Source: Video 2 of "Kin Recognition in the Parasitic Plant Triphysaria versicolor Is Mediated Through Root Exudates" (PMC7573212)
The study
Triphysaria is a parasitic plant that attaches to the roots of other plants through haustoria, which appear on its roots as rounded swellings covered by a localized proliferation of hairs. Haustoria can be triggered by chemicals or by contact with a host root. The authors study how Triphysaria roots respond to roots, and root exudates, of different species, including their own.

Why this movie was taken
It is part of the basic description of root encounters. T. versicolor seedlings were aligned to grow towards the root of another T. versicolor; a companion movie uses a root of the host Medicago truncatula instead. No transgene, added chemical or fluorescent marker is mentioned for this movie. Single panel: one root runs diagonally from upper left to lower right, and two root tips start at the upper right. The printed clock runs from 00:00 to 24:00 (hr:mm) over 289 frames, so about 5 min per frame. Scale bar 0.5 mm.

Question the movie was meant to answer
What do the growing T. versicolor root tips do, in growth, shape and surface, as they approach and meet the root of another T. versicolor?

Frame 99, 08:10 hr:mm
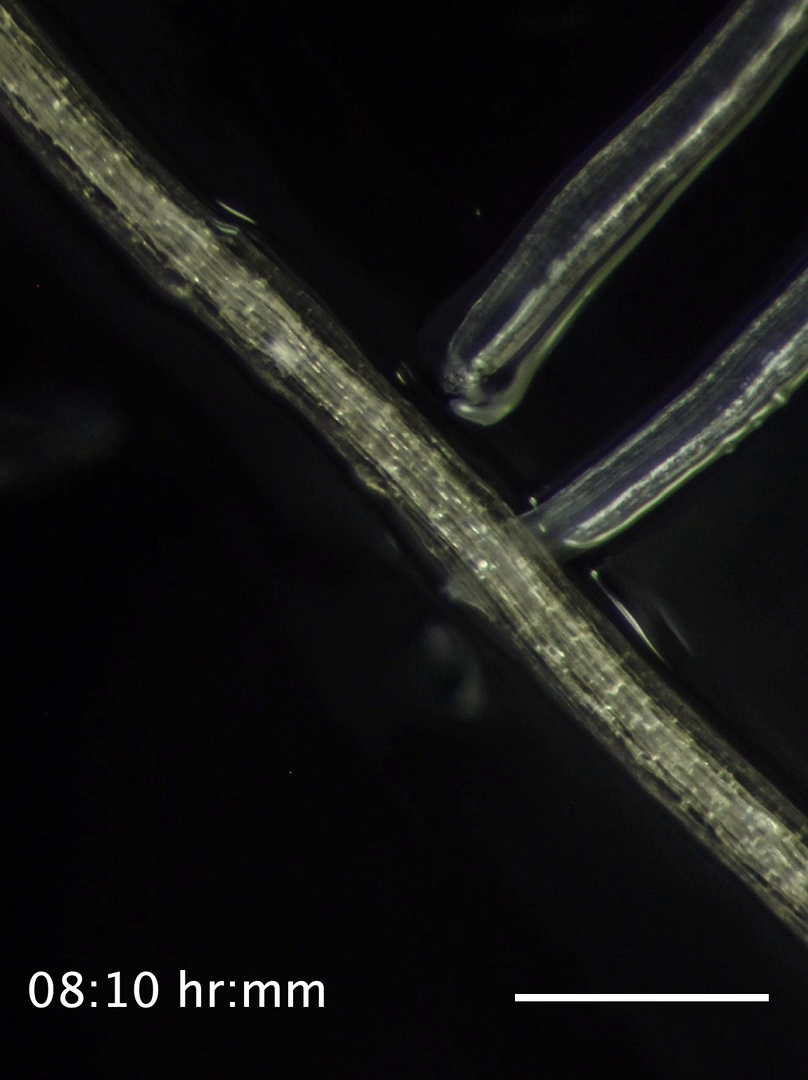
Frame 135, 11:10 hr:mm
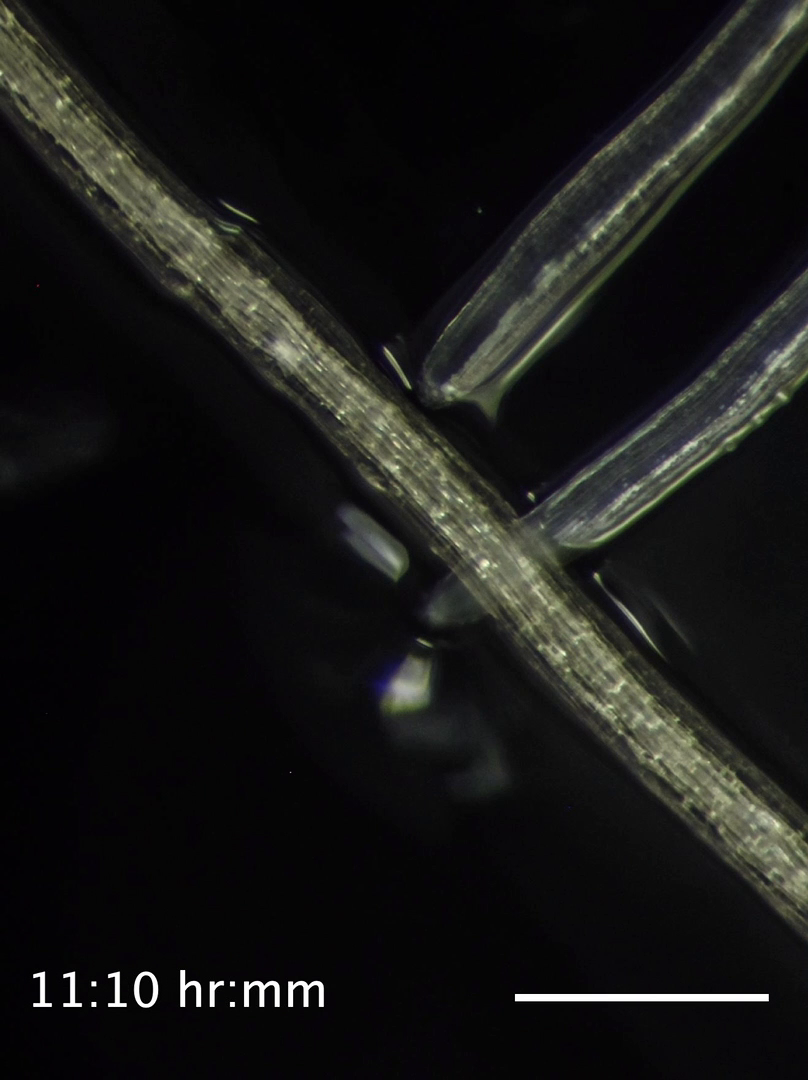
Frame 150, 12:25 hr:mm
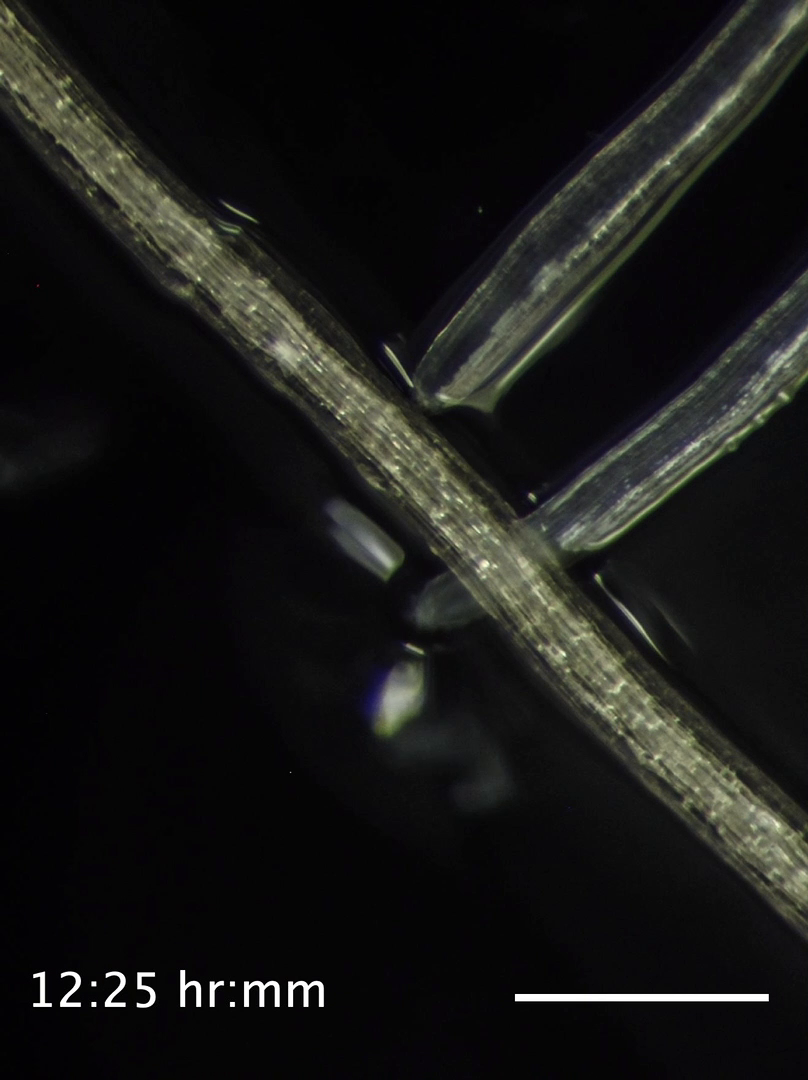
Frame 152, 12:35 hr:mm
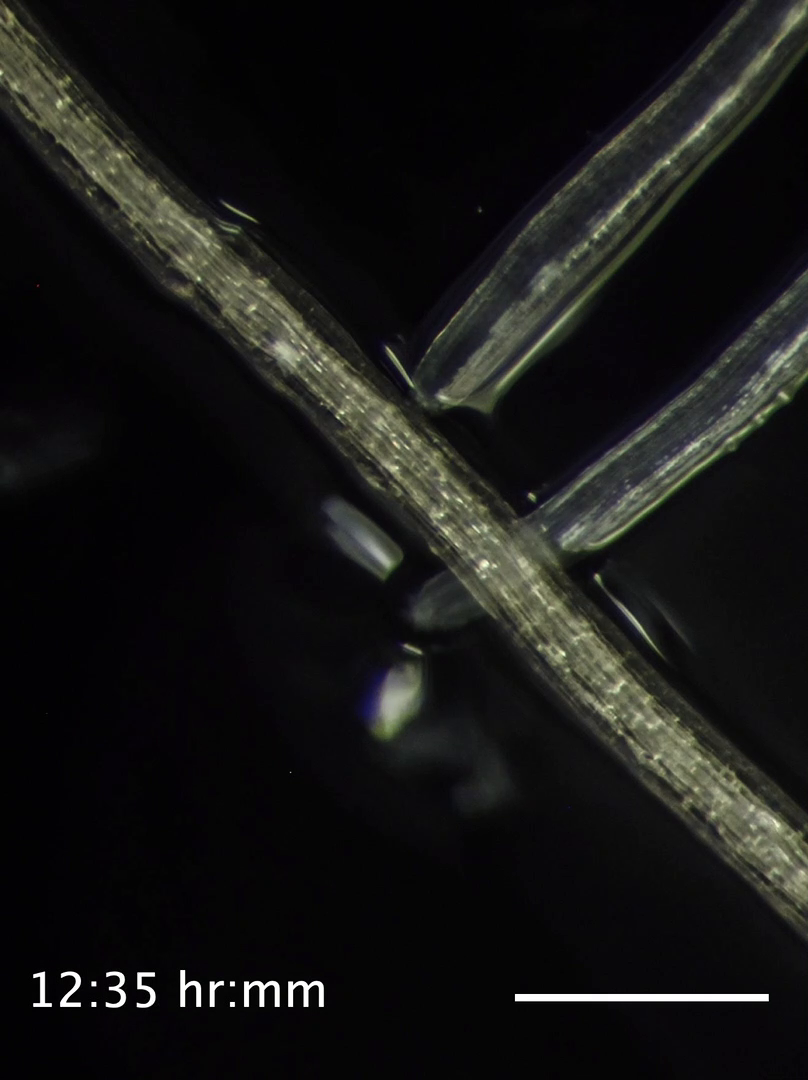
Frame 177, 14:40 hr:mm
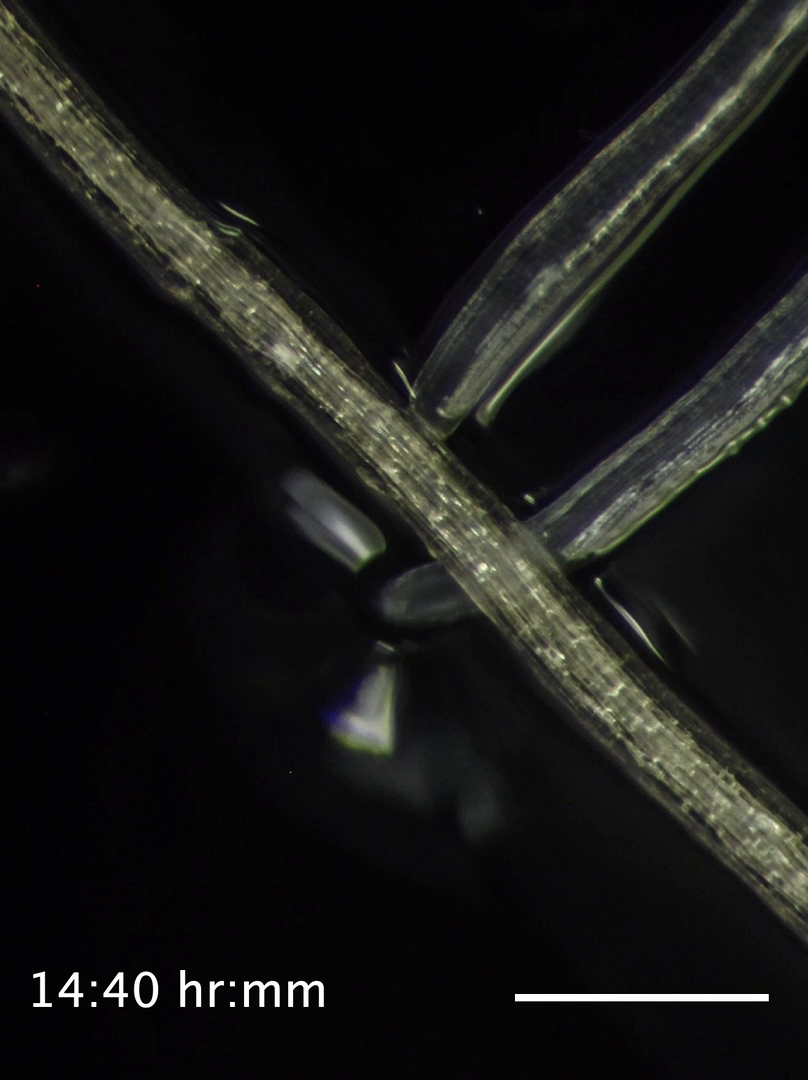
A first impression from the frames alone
The first root's fast-slow-fast growth: recovery coincides with the second root clearing the target, or with its own growth zone clearing the crossing. Seen: the visible apex approaches at about 60 µm/h, advances at only 20-30 µm/h for roughly nine hours after emerging, then returns to 45-60 µm/h between 17:05 and 18:25. The second root emerges about 0.2 mm away from 17:30-17:45, within the same interval. Inference: one option is mechanical coupling, with the second root slightly lifting the target or parting the gel and so unloading the first. Another is that the short elongation zone had by then moved past the crossing, so the tissue under the target no longer had to slide. A third is a rotation of the tip into the image plane, since its cell files look crisper after 18:25. A slowdown lasting hours after the tip is free is not what a simple obstacle at the apex would cause.

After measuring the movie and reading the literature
Root bows, creeps, then speeds up past obstacle
In one movie, one of two root tips that squeezed under another root crept at about 22 µm/h for nine hours while its shaft bowed sideways, then sped up to about 52 µm/h as the bow began to relax, one to two hours before its neighbour came out; the cause is untested.

Two Triphysaria roots grow at a third and pass beneath it. The first reader said root 1 is fast, then slow for hours after emerging, then fast again as root 2 clears the target.

What could not be tested comes first. There is no depth, no force and no single-root crossing, and the only other movie has no crossing. The cause is therefore inference, from one movie in which 1 of 2 crossing roots shows the behaviour.

The speed change itself is real. Root 1's tissue moved at 44-67 µm/h before and around contact. Past the target its tip made 22 µm/h for about nine hours, then 52 µm/h, with the break at frame 194 (189-199) from the tip edge and 199 (197-201) from the rim ahead of it. That is 15:40-16:40, one to two hours before root 2 is seen at frames 210-216. Coincidence with emergence is rejected; overlap with root 2's hidden passage is not.

Sliding at the near edge had ended by frames 124-136, but tissue just past the far edge moved until about 152-164. The growth zone cleared the far edge one to three hours before recovery.

The new clue is shape. Beside the crossing root 1's shaft moved 16-17 µm sideways between frames 118 and 184, less at each of three positions farther away, turned at frames 184-202 and came back by up to 10 µm. None of six positions on root 2 recoiled. The far shaft shifted the opposite way and reversed. This resembles a loaded strut partly released, and I favour impedance followed by release, at about 50%.

Several measurements go against it. Recoil is partial. Root 2 crossed without a slow phase, at about 44 µm/h, though its near-edge tissue still slid. Root 2 was also slow, about 18-25 µm/h, before it crossed, so a shared environmental change stays possible, and a focus or exposure jump falls near the onset of root 1's slow phase. Pure tilt needs a dive of over 400 µm and is unlikely. Whether the growth zone's clearing or root 2's passage triggered release is undecided.

The paper says only that roots continued to grow past, and Figure 1B shows three stills. Slowing, a shorter growth zone and buckling under load are known in poplar, and barrier slowing in Arabidopsis. What is left is an unreported example of known root mechanics, in one root.

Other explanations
1. Growth zone clearing the crossing is sufficient, without loading (about 10%). For: far-edge sliding ends 1-3 h before recovery. Against: root 2 advanced at 41-46 µm/h at f216-245 while its near-edge tissue still slid at 12-20 µm/h, unless root 1 had loosened the crossing.
2. Root 2's passage frees root 1: a version of the favoured explanation, about 15 of its 50 points. For: overlap in time. Against: root 1's bow grew from about f124, before root 2 reached the target; no lift is measurable.
3. Shared environmental change, including light or plate disturbance near f62-63 (about 18%). For: root 2's texture moved at 18-25 µm/h at f64-136 while root 1 was slow, both fast at the end. Against: root 2 had already slowed by f21-40 (texture 27-32 µm/h, then 18-27), ahead of root 1, and root 2's transit at about f155-213 (about 43 µm/h, rough) suggests earlier recovery.
4. Tilt or depth only (about 8%). Needs about 65° for 9 h, over 400 µm deep. Tip-edge width was 11-21 px, rather wider late, which does not match a deep dive followed by return to focus. The apex was dim at first, so some tilt is likely.
5. Touch or kin signal slowing growth, later lost (about 5%): no test here.
Remainder (about 9%): cause not listed.

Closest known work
Nearest, passages opened: PMC5066484, poplar roots growing into a force sensor. Same: growth drops on contact, elemental elongation halves, growth zone shortens 30%, root buckles; growth partly recovers before buckling. Differs: obstacle at the apex, a few hours, ended at buckling. 
PMC8651006, passages opened, Arabidopsis and a barrier: slower growth and step-like bending through less cell elongation; the root grows along a rigid barrier. It cites Croser 1999 on pea root recovery from impedance, not opened.
PMC9366319, PMC7522252: seen in search lists only.
PMC7573212: source paper, passages opened, no kinematics.
Left as new: the timing of slow phase, bow and partial recoil in one root passing beneath a conspecific root. I found no such measurement for Triphysaria in the searches, which covered titles and abstracts only.

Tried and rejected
Coincidence with root 2's visible emergence: rejected, recovery comes first. Target drift or bowing as the source of the speed change: too small and too slow. Root width as a depth measure: unstable, not used. Hidden tips through the target by brightness: rough times only. Root 2's pre-contact tip edge: gave 13-33 µm/h depending on feature and interval, because a bright rim sits ahead of the tip; texture speeds are used instead. Far-shaft edge at x=400 jumped between features and is not used. First far-edge tracker jumped and was replaced. Video 1 as control: no crossing.

